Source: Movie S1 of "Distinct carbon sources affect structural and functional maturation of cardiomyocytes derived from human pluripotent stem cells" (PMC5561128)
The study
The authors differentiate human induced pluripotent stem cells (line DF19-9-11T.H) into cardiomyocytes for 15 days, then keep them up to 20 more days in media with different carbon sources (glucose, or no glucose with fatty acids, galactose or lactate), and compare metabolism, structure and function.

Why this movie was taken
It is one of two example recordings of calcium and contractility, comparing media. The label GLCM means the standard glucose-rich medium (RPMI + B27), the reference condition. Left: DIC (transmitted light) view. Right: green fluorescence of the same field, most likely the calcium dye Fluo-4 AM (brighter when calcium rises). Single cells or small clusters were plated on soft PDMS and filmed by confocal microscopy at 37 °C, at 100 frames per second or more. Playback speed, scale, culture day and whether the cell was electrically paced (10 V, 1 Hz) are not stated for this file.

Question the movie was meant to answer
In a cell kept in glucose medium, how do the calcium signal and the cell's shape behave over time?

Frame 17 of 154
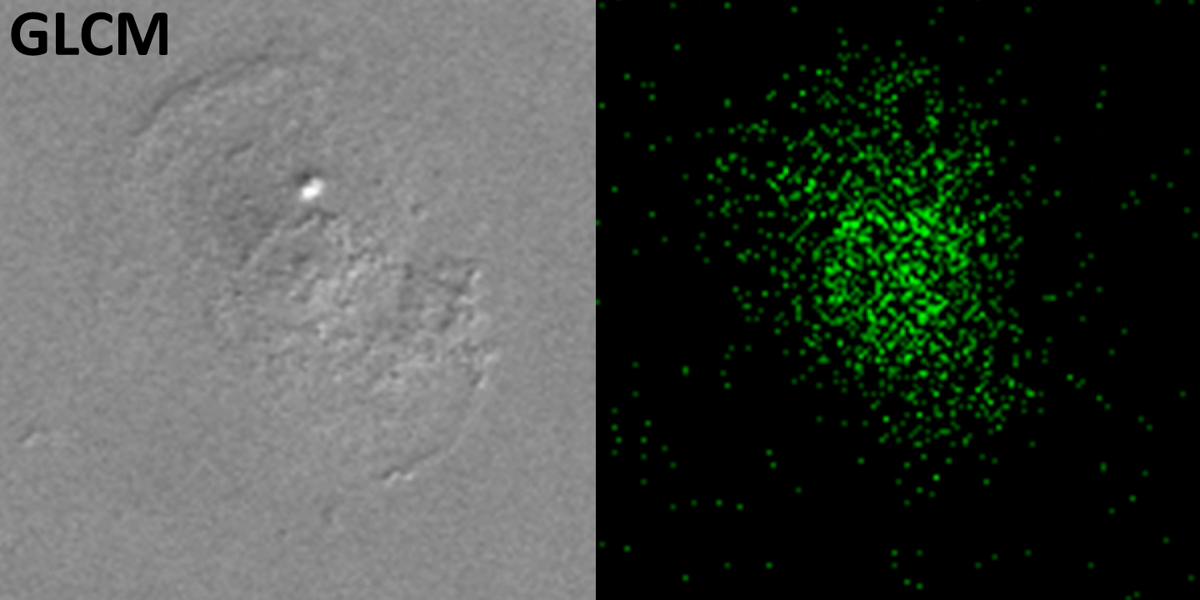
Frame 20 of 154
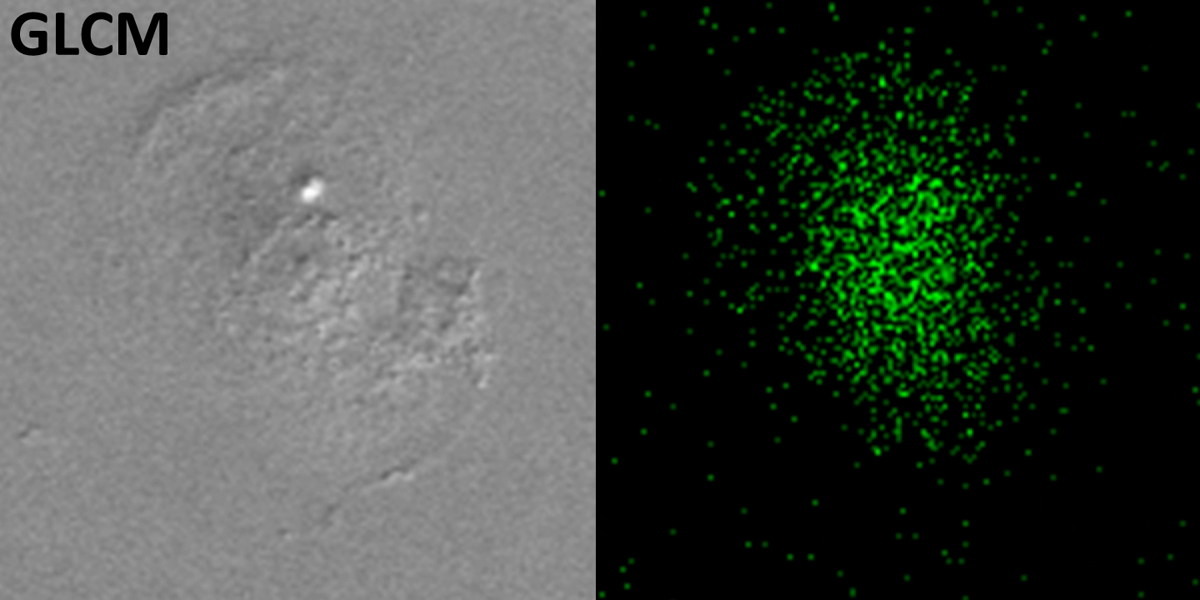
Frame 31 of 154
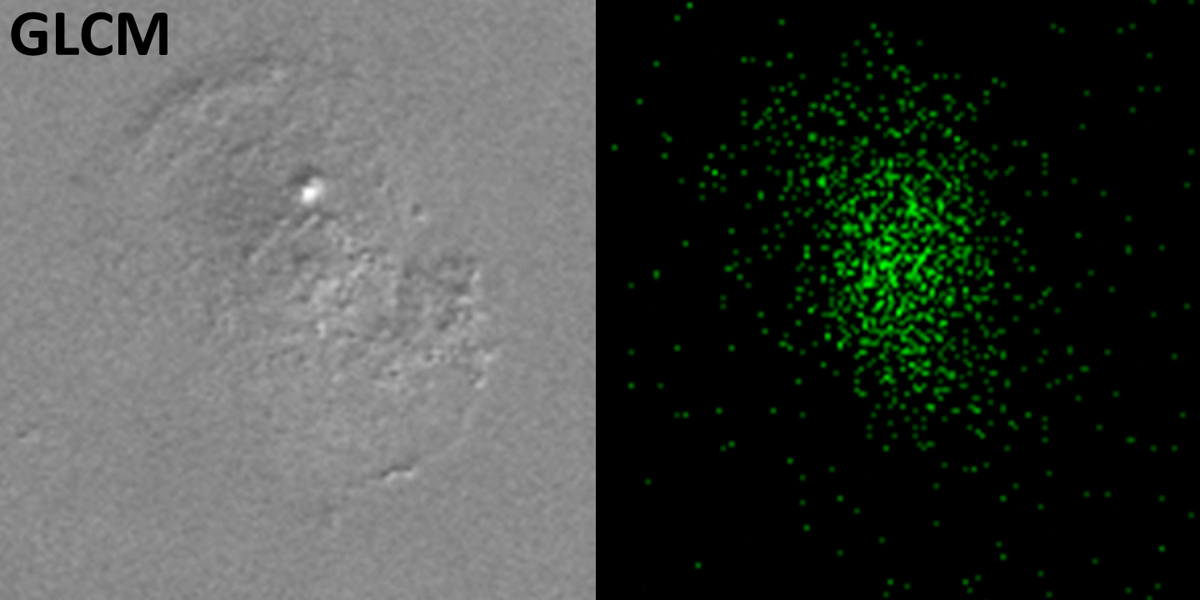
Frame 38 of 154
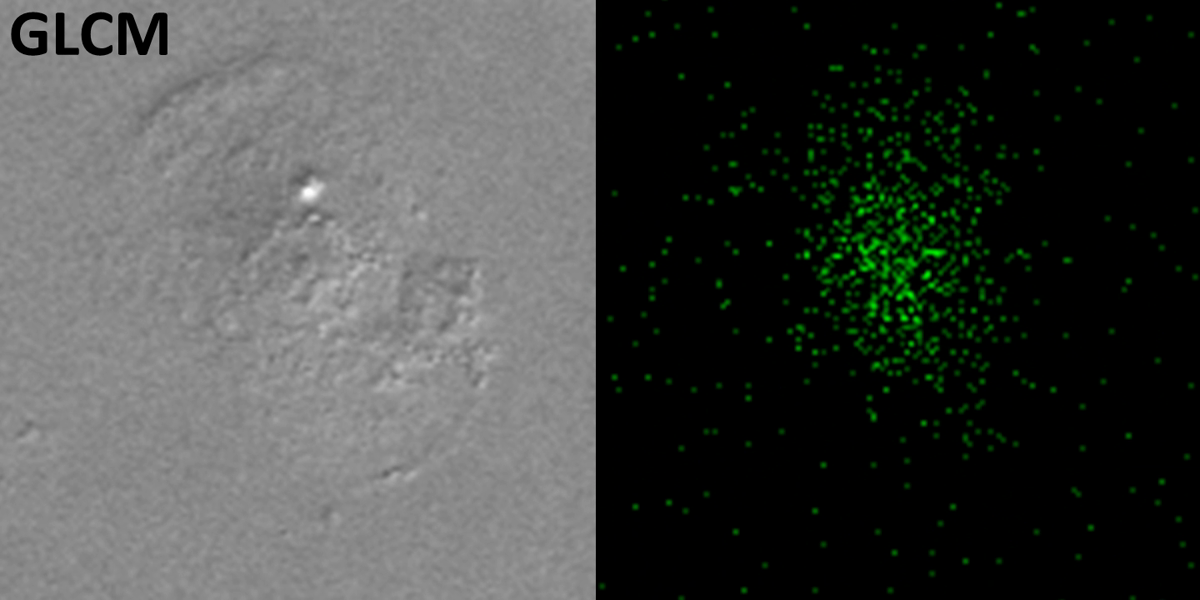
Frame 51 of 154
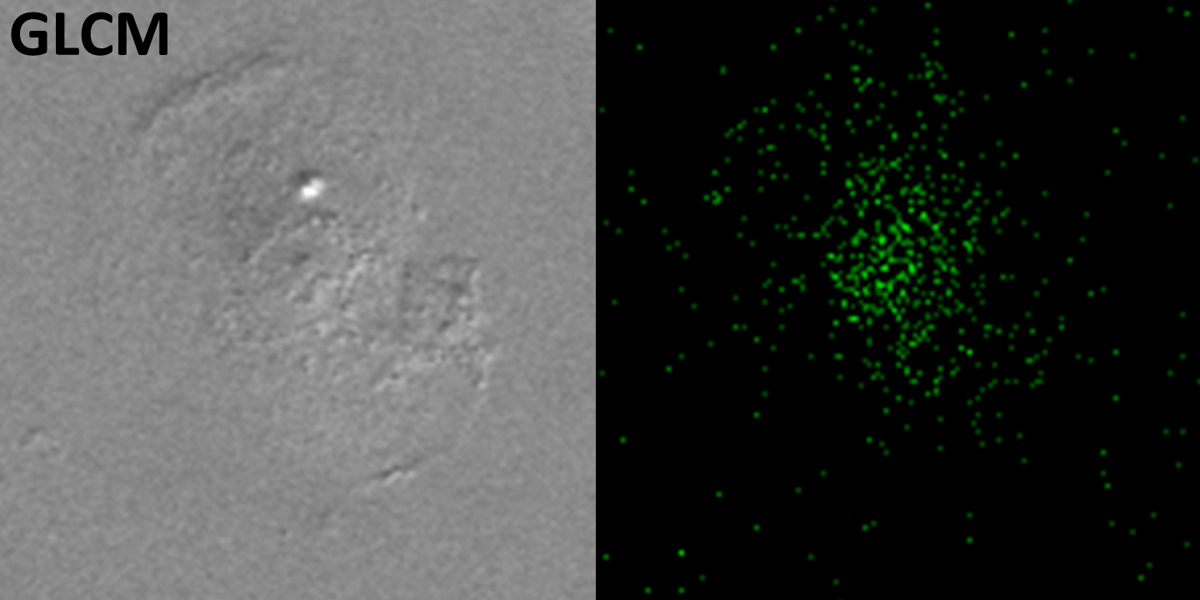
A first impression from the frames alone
Calcium leaves the margins first and lingers in a compact, rounded, nucleus-like core. Seen: the whole cell brightens together, but by frame 31 the margins have lost about two thirds of their rise and the middle about one third, each against its own peak (earlier measurement). In frames 37 to 42 the remaining signal sits in a compact, roughly round zone with a fairly distinct lower edge, whereas at frames 20 to 28 the bright area is broader and more irregular. Established: nuclear calcium decays more slowly than cytosolic calcium in rat ventricular cells (PMC6373492). Inference: the core may be the nucleus and perinuclear region, so a whole-cell trace would mix two decays and overstate how slowly the myofibrils lose calcium. Alternatives are local dye saturation, stronger buffering, dye in organelles, or a black-level cut-off that removes weak margin signal early.

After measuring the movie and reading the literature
Calcium drains last from a nucleus-sized cell core
In one beat of one lab-grown human heart cell, calcium fades about twice as slowly in a small central patch, possibly the nucleus and its surroundings, as in the thin edges, a delay already described for the nucleus in this type of cell.

No nuclear stain exists in this recording, so whether the slow core is the nucleus cannot be tested; what follows is one beat of one glucose-medium cell, plus one beat of a second cell.

When a heart cell relaxes, calcium is pumped out of the cytosol, while calcium in the nucleus must first diffuse out. The reader suggested that this cell's bright centre behaves that way. The timing claim holds in the one beat available.

The green image consists of sparse photon-like events with non-linear grey levels, so I counted events and corrected for pile-up. In frames 31-34 the margins keep 0.31 of their rise and the core 0.66; in frames 39-44, 0.04 and 0.26. Decay slows steadily inward, from 5.2 to 12.1 frames. The lag survives changes of core radius and baseline and exceeds simulated shot noise.

The shape claim needs trimming. The compact zone of frames 37-42 is nearly the same size as the resting bright zone; only after subtracting rest is there a smaller, rounder residual, with a graded edge.

Artefacts are mostly excluded. The lag persists with higher-level events only and with a thinned core. Contraction moves the first cell less than one native pixel and is mostly over while the lag continues. Saturation is unlikely, because the core ends further above its own rest than the margins, but that argument works only for the inner core, and comparing equally bright zones gave mixed results.

The second movie partly repeats the pattern: a central patch is slow while an equally bright part is fast, and the patch peaks later, at frame 18 against 12-13. But its right end is also slow, that cell moves much more, and I chose the patch after seeing the map.

A nucleus fits the size, the smaller relative rise and the slower decay. Against it, slower rise was not significant in the first cell and absent at onset in the second. Perinuclear buffering or weaker pumping remains possible.

The source paper plots whole-cell-type traces, and I found no regional comparison. Slow nuclear calcium is already described in human stem-cell-derived ventricular cardiomyocytes and rat cells. What remains is a caution about whole-cell traces, and it is small: about one frame, or 7%, in this cell. This is a sound observation of an ordinary, known kind of effect.

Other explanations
1. Stronger buffering, weaker pumping, or mitochondrial/ER calcium in the thick perinuclear zone (about 20%, may coexist). For: high resting signal, graded falloff, slow right end of S2. Against: static trapped dye alone cannot slow a normalized decay. Not separable here. 
2. Dye or detector saturation (about 5%). For: in S1 slowness and brightness rise together, and the matched-brightness test is mixed: peak occupancy 0.5-0.7 gives 0.40±0.04 (r<11) vs 0.20±0.04 (r 11-16) in frames 35-38, but the inner pixels may still be brighter, and at 0.4-0.5 the inner ring is 0.17±0.08 vs 0.16±0.03 outside. Against: saturation compresses relative change, yet core/rest in frames 39-44 is 1.43 vs 1.15 (difference CI 0.12-0.46), assuming similar resting calcium; this argument fails for the middle ring (frames 35-38: 1.41 vs margin 1.46). In S2 the brightest region is among the fastest and late F/F0 is 3.43 in the patch, 2.35 at left. 
3. Black-level cut-off or display compression (about 2%). Against: lag persists with only level >=2 (0.30 vs 0.09) or >=3 events (0.29 vs 0.05), and with the core thinned to margin-like brightness (0.41±0.13). 
4. Contraction (about 3% in S1). S1 displacement is about 0.2 px at the centre and up to about 2.75 px on the cell, under one native pixel, mostly gone by frames 35-40. One patch outside the cell read 4.6-5 px, unexplained (debris or poor tracking). S2 moves much more: about 8 px at the patch and up to about 20 px at the right in frames 14-19, but 0.4 px at the patch and about 4 px at the right in frames 26-34, so S2 values during contraction are less secure. 
5. Shot noise: not reached in 5,000 simulations.

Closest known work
Nearest: PMC6466844 (opened in passages): human ES-cell-derived ventricular cardiomyocytes, Fluo-4, confocal line scan with identified nuclei, 0.5 Hz pacing, n=14 cells. Same: nuclear decay (and rise) significantly prolonged; caged-calcium control argues against a dye artefact. Differs: ES line, identified nucleus. Left as new here: only a one-cell estimate of how little the core biases a whole-cell trace. 
PMC6373492 (opened in passages): rat ventricular myocytes, nuclear tau 773 vs cytosolic 416 ms before isoprenaline; similar ratio, different species and maturity. 
PMC5349585 (opened in passages): nuclear and cytosolic transients measured separately in rat neonatal and patient iPS-derived cells; Rhod4 gave similar nuclear dynamics; emerin study. 
PMC9448542 (opened in passages): cytosolic and nuclear calcium in hiPSC-CMs, drug study. 
PMC4405540 and PMC10705675: abstract in search only.

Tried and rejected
Pixel-wise residual maps: too noisy at the margins. Equal-brightness comparison within S1: mixed, see rivals. Automatic core finding in S2 failed, picking a thin edge strip, so a hand-placed ellipse plus a disc map over the cell was used. First motion script crashed and was rerun. Absolute times not computed because the frame interval is unknown. Slower core rise was tested and not established in S1.

